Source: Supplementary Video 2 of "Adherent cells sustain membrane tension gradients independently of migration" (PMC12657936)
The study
The authors use the fluorescent membrane probe Flipper-TR and fluorescence lifetime imaging (FLIM) to map membrane tension in artificial bilayers and in cultured cells, and test what actin and adhesion to the substrate do to it.

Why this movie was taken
It is part of the description of freely migrating cells. Live human U2OS cells, with no drug treatment mentioned, on fibronectin-coated glass, are stained with Flipper-TR and imaged by confocal FLIM, probably at the bottom membrane as in the related figure. Colour is the average probe lifetime, from 4.0 ns (dark blue) to 5.2 ns (dark red); lifetime responds to lipid packing and is used as a readout of tension. A dark mask covers pixels with few photons, so background colour is not meaningful. One frame every 10 min; clock in min; axes in µm (field about 64 µm). The first frame is a title card; more than one cell may be shown in succession.

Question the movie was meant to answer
How is Flipper-TR lifetime distributed across a migrating cell, and does that distribution change over time as the cell's edges move?

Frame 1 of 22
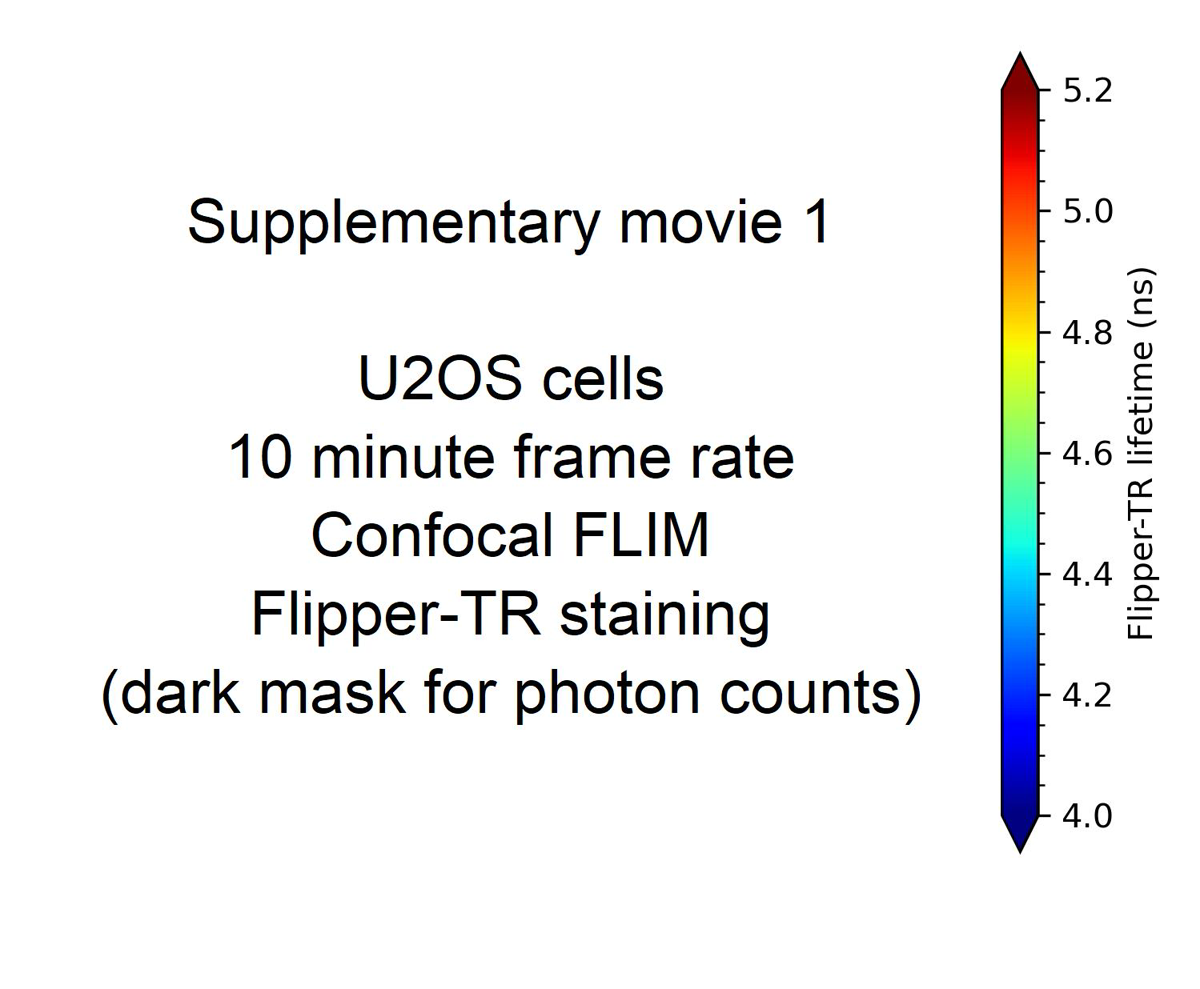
U2OS cells, a human osteosarcoma line, crawl on fibronectin by gripping it with integrins. At the front, branched actin polymerises against the plasma membrane and pushes it outward; elsewhere, myosin-driven contraction and the release of adhesions let the edge retract. The membrane is a nearly inextensible bilayer tethered to the actin cortex and held to the glass at adhesions, so pushing and pulling at the edges should load it with tension. Whether that tension evens out by lipid flow or stays local is debated: in some cells it spreads within seconds, while in others cortex-bound proteins appear to resist the flow.

Flipper-TR inserts between the lipids, and its two fluorescent groups are forced flatter when lipids pack tightly, which lengthens its lifetime. In cell membranes, higher tension usually goes with longer lifetime, probably through lipid reorganisation, but composition also matters, so regional differences need not be purely mechanical. Internalised probe in endosomes could also report shorter lifetimes.

No cell is visible yet: this title card only sets the 4.0–5.2 ns scale and the 10 min interval. That interval suits edge advance, retraction and adhesion remodelling, but would miss tension changes that equilibrate within seconds.

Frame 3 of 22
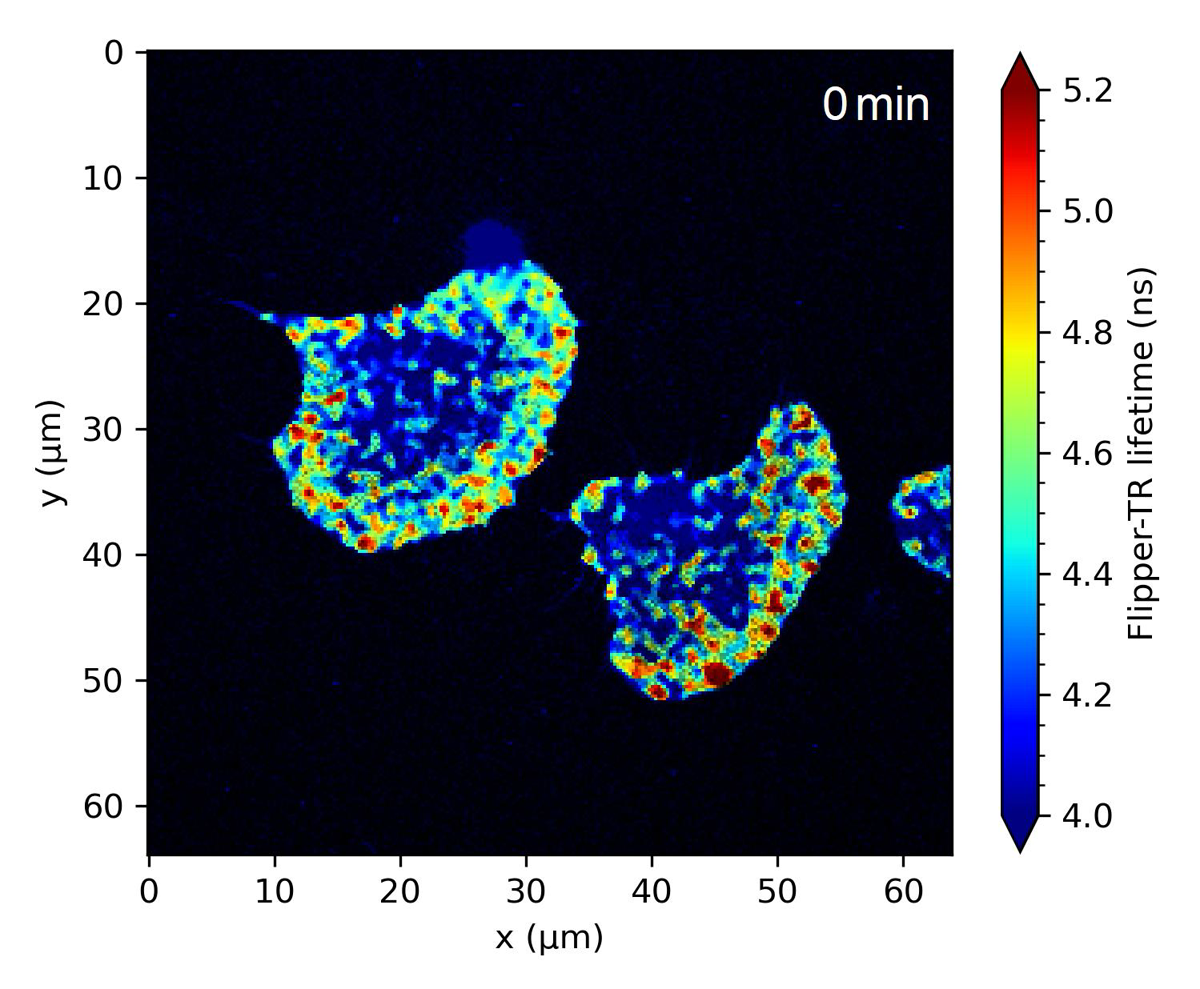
The cells are already polarised, and their membrane is not uniform. In both whole cells, Flipper-TR lifetime is longest in a band several micrometres deep behind the smooth convex edge, averaging about 4.6-4.7 ns over the outer 2 µm with patches above 5 ns, and falls to about 4.1 ns or below toward the centre. Convex edges like these are usually lamellipodia, where branched actin pushes on the membrane, while the opposite concave sides, with thin tethers that look like retraction fibres, are probably trailing. The contrast is strong in the right cell, whose concave margin averages only about 4.1-4.4 ns, but weak in the left one, at about 4.4-4.6 ns. One frame cannot prove direction.

If lifetime reports tension here, it is held high near the presumed front instead of evening out, probably because cortex and adhesions hinder lipid flow; in HeLa cells, pulled tension does not spread over micrometres within several minutes (PMC11580022). Internal membranes carrying probe could also lower the central values, and the micrometre-sized patches within the band may be partly photon noise.

The left cell also has a smooth round body at its margin, perhaps a bleb with little cortex beneath, perhaps loose material; it reads near 4.0 ns but is too dim to trust.

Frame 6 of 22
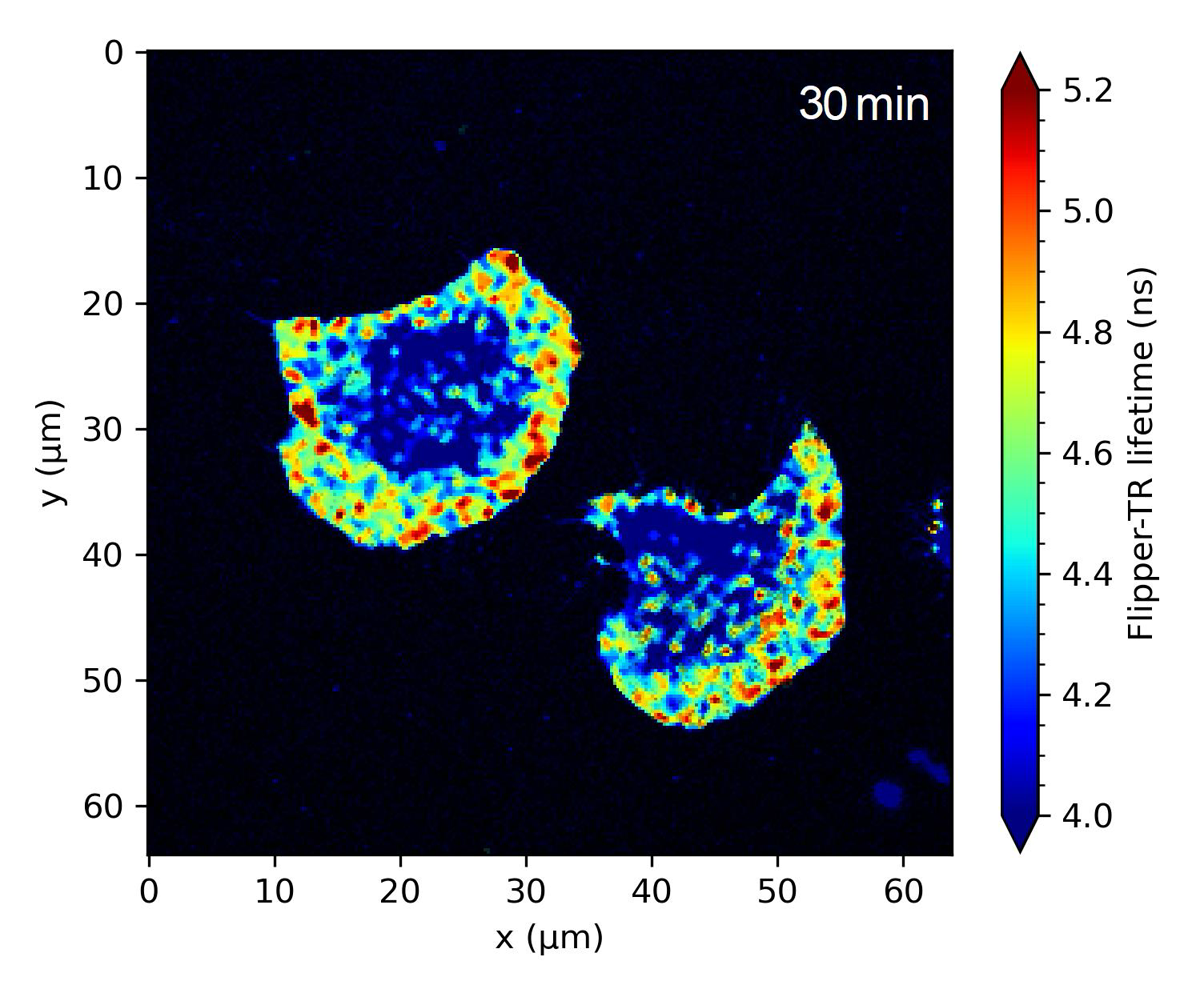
The right cell crawls in the direction its long-lifetime band predicted: its lower convex edge advances about 2 µm and its outer lower flank 3-5 µm, roughly 0.1 µm/min. Meanwhile the concave side pulls in by 2-3 µm and a notch deepens between the remaining tethers, as expected if contraction outlasts some adhesions. The cell's spread area hardly changes, so ground gained in front balances ground lost behind.

The band moves with the edge: the outer 2 µm of the front keeps averaging about 4.7 ns, new ground included, against about 4.1-4.4 ns at the withdrawing rear. Its individual hot spots do not recur from one time point to the next, so they are noise or turn over within 10 min. The gradient itself is maintained for 30 min, probably by continuing actin push and adhesion.

A third cell, at the field's border, withdraws almost out of view. It averages only about 4.2 ns throughout and leaves faint threads and spots, as expected if lifetime is short where a margin retracts, though little of it is visible.

The left cell weakens a simple link to advance. Its convex edge hardly moves, yet the band persists there and is also clear along the opposite side, which fills in by only about 1 µm. A spread, adhered margin may be enough.

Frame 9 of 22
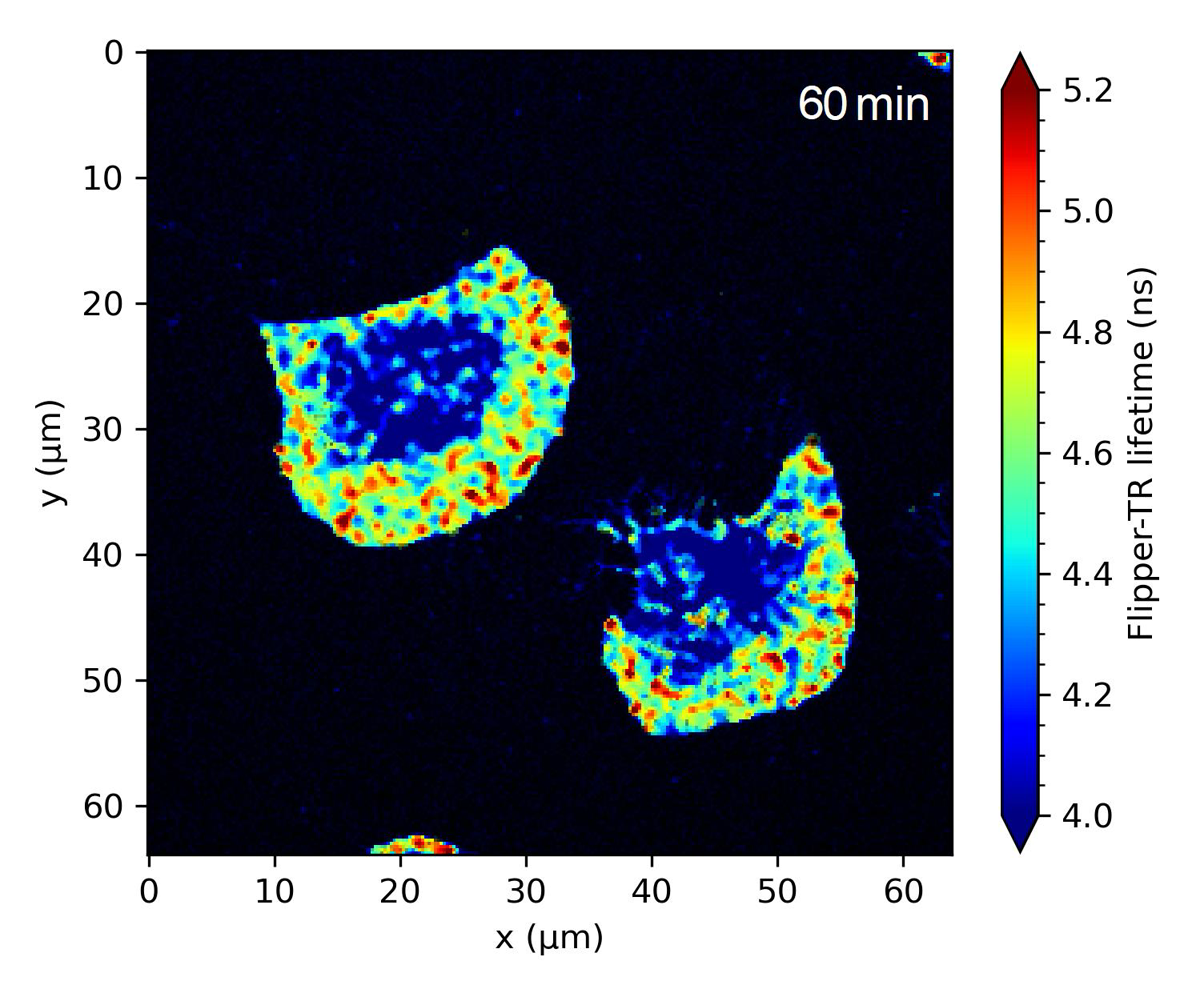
The right cell keeps crawling, more slowly, and its front and rear membranes diverge further. Its outer flank pushes out about 1 µm and its outer lower corner 2-3 µm, mostly by 40 min, and the front's outer margin still averages about 4.7 ns. At the concave rear, the margin withdraws roughly 2 µm, leaving thin retraction fibres, and its narrow long-lifetime rim breaks into short segments, so that its outermost micrometre falls from about 4.35 to 4.2 ns. Contraction is probably outlasting adhesions there, and tension may drop as they let go, though the dim fibres give unreliable lifetimes.

Two margins, probably of other cells, enter at the field's borders, and by 60 min the convex lower one averages about 4.7 ns. A dim sliver at the bottom of the scale lay there at 50 min; it could be this cell's thin edge or loose material, so how fast the long lifetime was established cannot be judged.

The left cell barely moves, apart from another micrometre of filling on its concave side, yet its band persists around the perimeter and spreads inward on the convex flank, where membrane 2-4 µm from the edge rises from about 4.5 to 4.7 ns. This strengthens the idea that net advance is unnecessary: local adhesion, or actin pushing balanced by retrograde flow, could suffice.

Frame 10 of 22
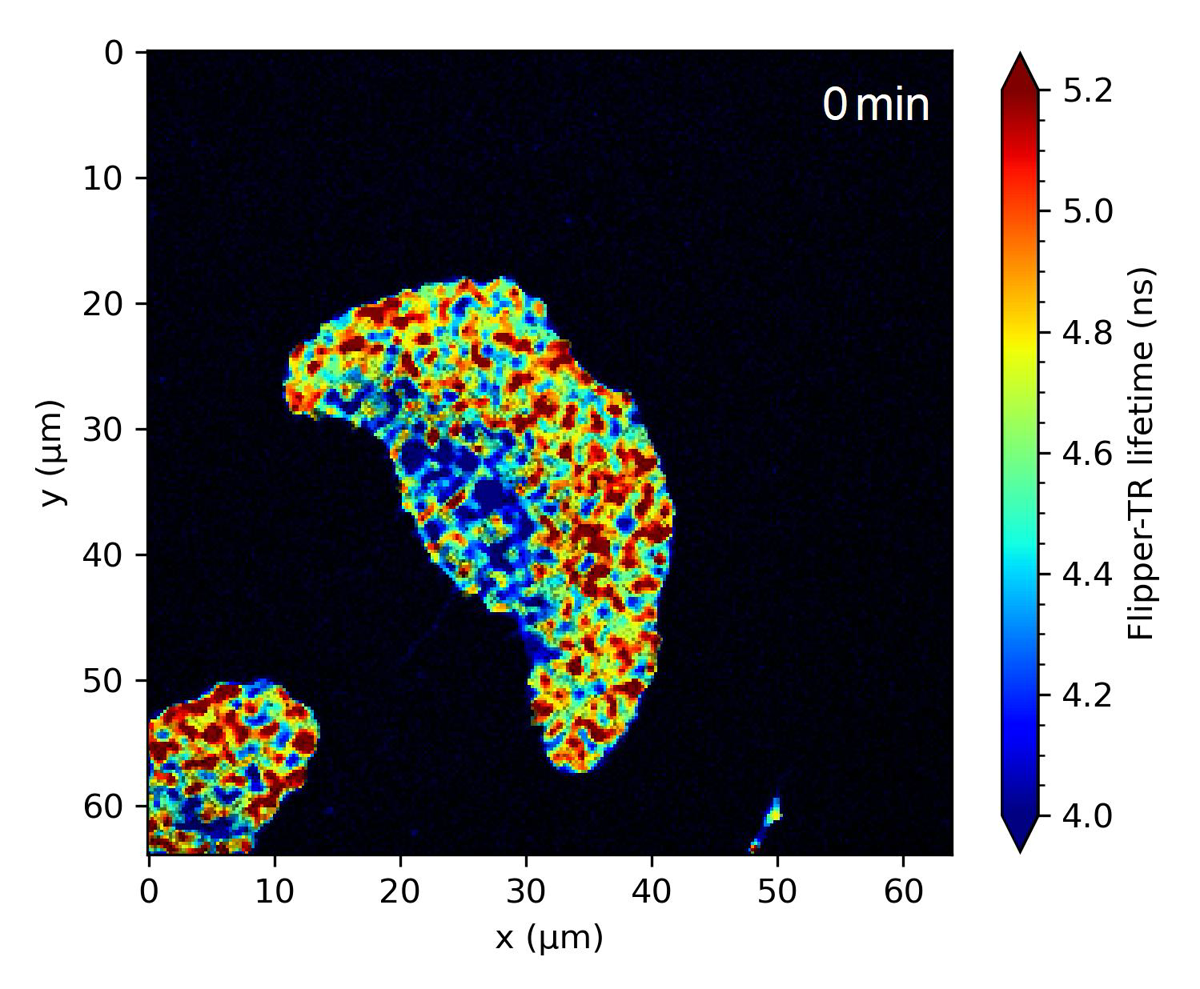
This is a different cell in a new field, with the clock back at 0 min, so the jump from the previous frame is not a response. The new cell shows the same asymmetry: Flipper-TR lifetime is long, mostly about 4.6 to above 5 ns, across the convex flank and both horns of the crescent, and drops to about 4.0–4.4 ns in a pocket next to the concave side. A faint thread that looks like a retraction fibre trails from that side, so the cell is probably crawling toward its convex flank.

The long-lifetime zone is deeper here, roughly 10 µm, and the low pocket sits toward the presumed rear rather than at the centre. A broad, well-adhered lamella with the cell body behind it could produce this, but internal membranes carrying probe could also lower the pocket's values. The sharp patchiness may be largely photon noise. If the band marks the front, this flank should advance while the concave side withdraws.

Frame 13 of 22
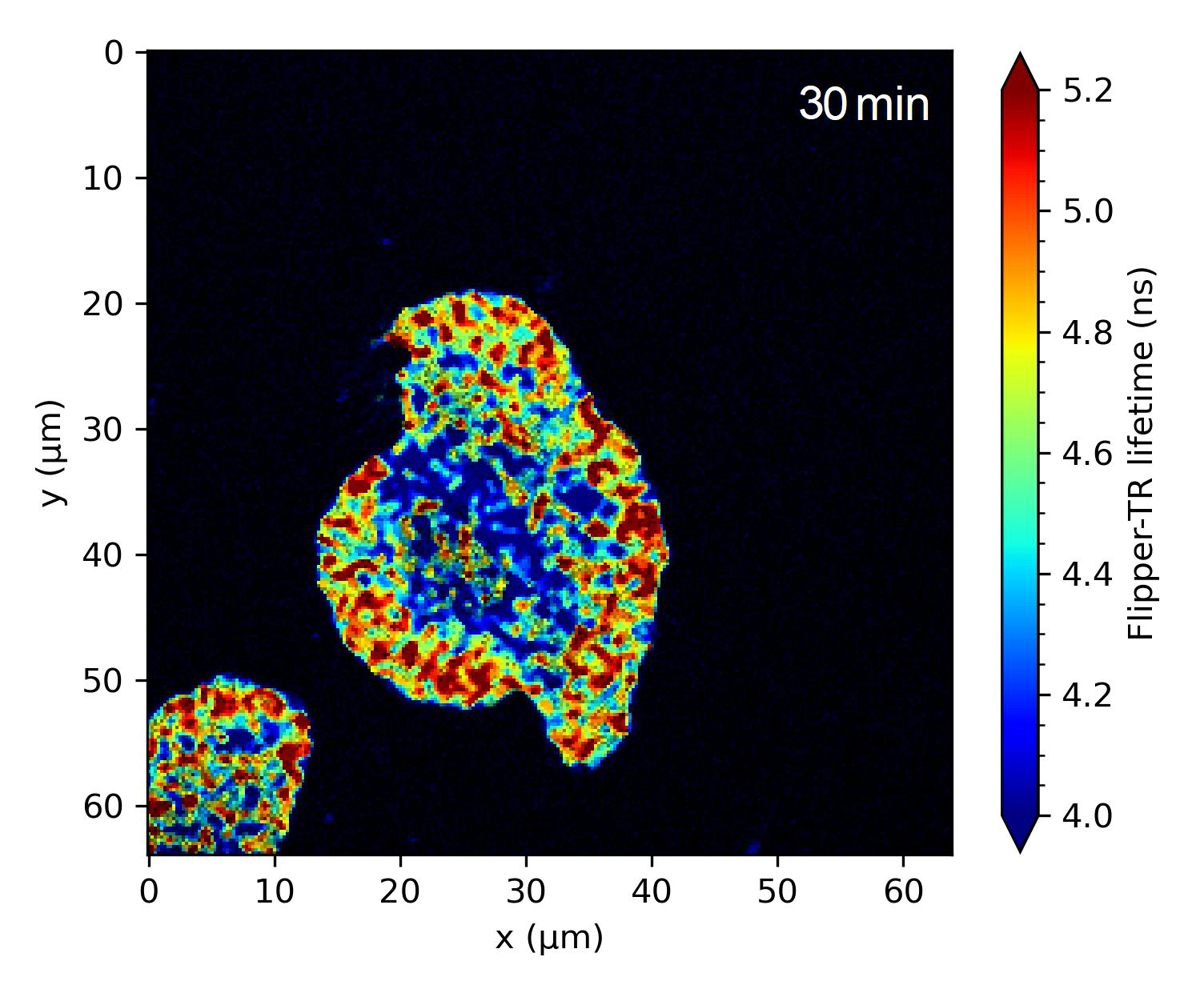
The cell does the opposite of what my last note predicted: it repolarises, or at least opens a second front, on its concave side, while most of the convex flank stays within about 1 µm of its starting place. The concave margin first gains a long-lifetime rim only 1-2 µm wide by 10 min, reaching about 4.9 ns in its outermost micrometre where it had read about 4.5. It then spreads into a rounded lobe, pushing out roughly 8-10 µm in all, fastest between 10 and 20 min. Actin polymerisation and new adhesion probably drive this.

Flipper-TR averages about 4.7-4.9 ns across the ground the lobe gains, no less than in the old margin, so the former low-lifetime side acquires the high band as it protrudes. The low pocket now lies centrally and is wider, while the old flank's band thins to perhaps 6 µm.

The upper horn shortens by about 8 µm, mostly in that same fast interval, leaving retraction fibres. Fronts may compete for actin or membrane, although the cell's total spread area grows by about 10%. The horn's tip still reads long, so long lifetime does not by itself mark advance.

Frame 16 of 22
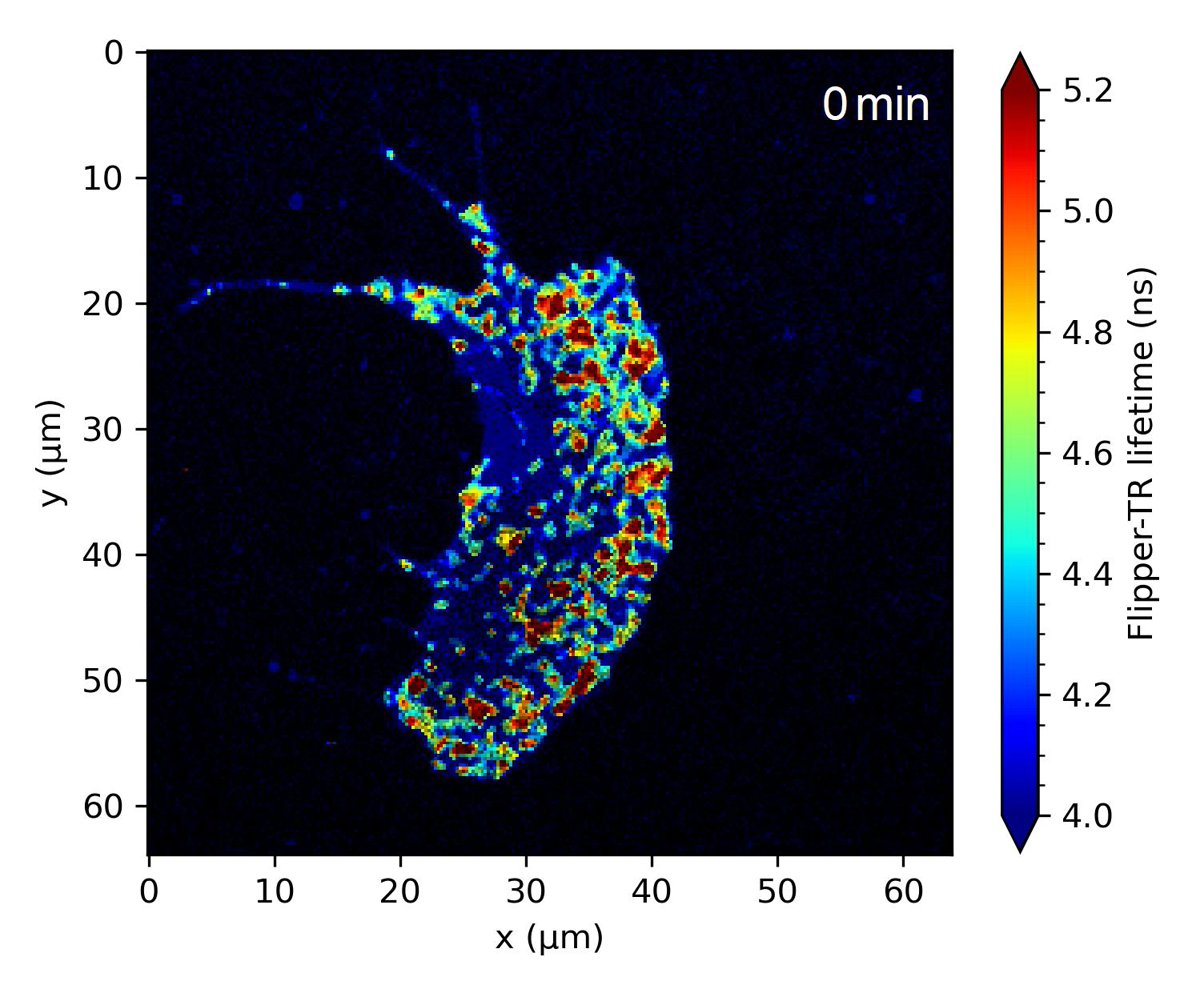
The second cell finishes reorganising: by 50 min its new front has become a broad, continuous margin. The lobe pushes its side edge out about 2 µm and its lower edge about 3 µm, absorbing the lower horn and erasing the notch. The upper horn narrows to a point as its concave side pulls in by about 4-6 µm, so it probably becomes a tail, and the old convex flank gives up about 1 µm, so the whole cell is now shifting toward its new front. Flipper-TR still averages about 4.7-4.8 ns around most of the perimeter, including that tail and the old flank, while the centre stays low. Actin push at the lobe and contraction against remaining adhesions at the tail could both sustain this.

The clock then resets for a third cell. This crescent trails long, retraction-fibre-like threads from its upper corner and concave side, suggesting recent withdrawal there. High values concentrate toward the convex side but as separated patches, averaging about 4.5 ns, with a pocket near 4.0 ns by the concave margin. Weaker signal may exaggerate this patchiness. The second cell's reversal makes shape alone a poor predictor of where this one will go.

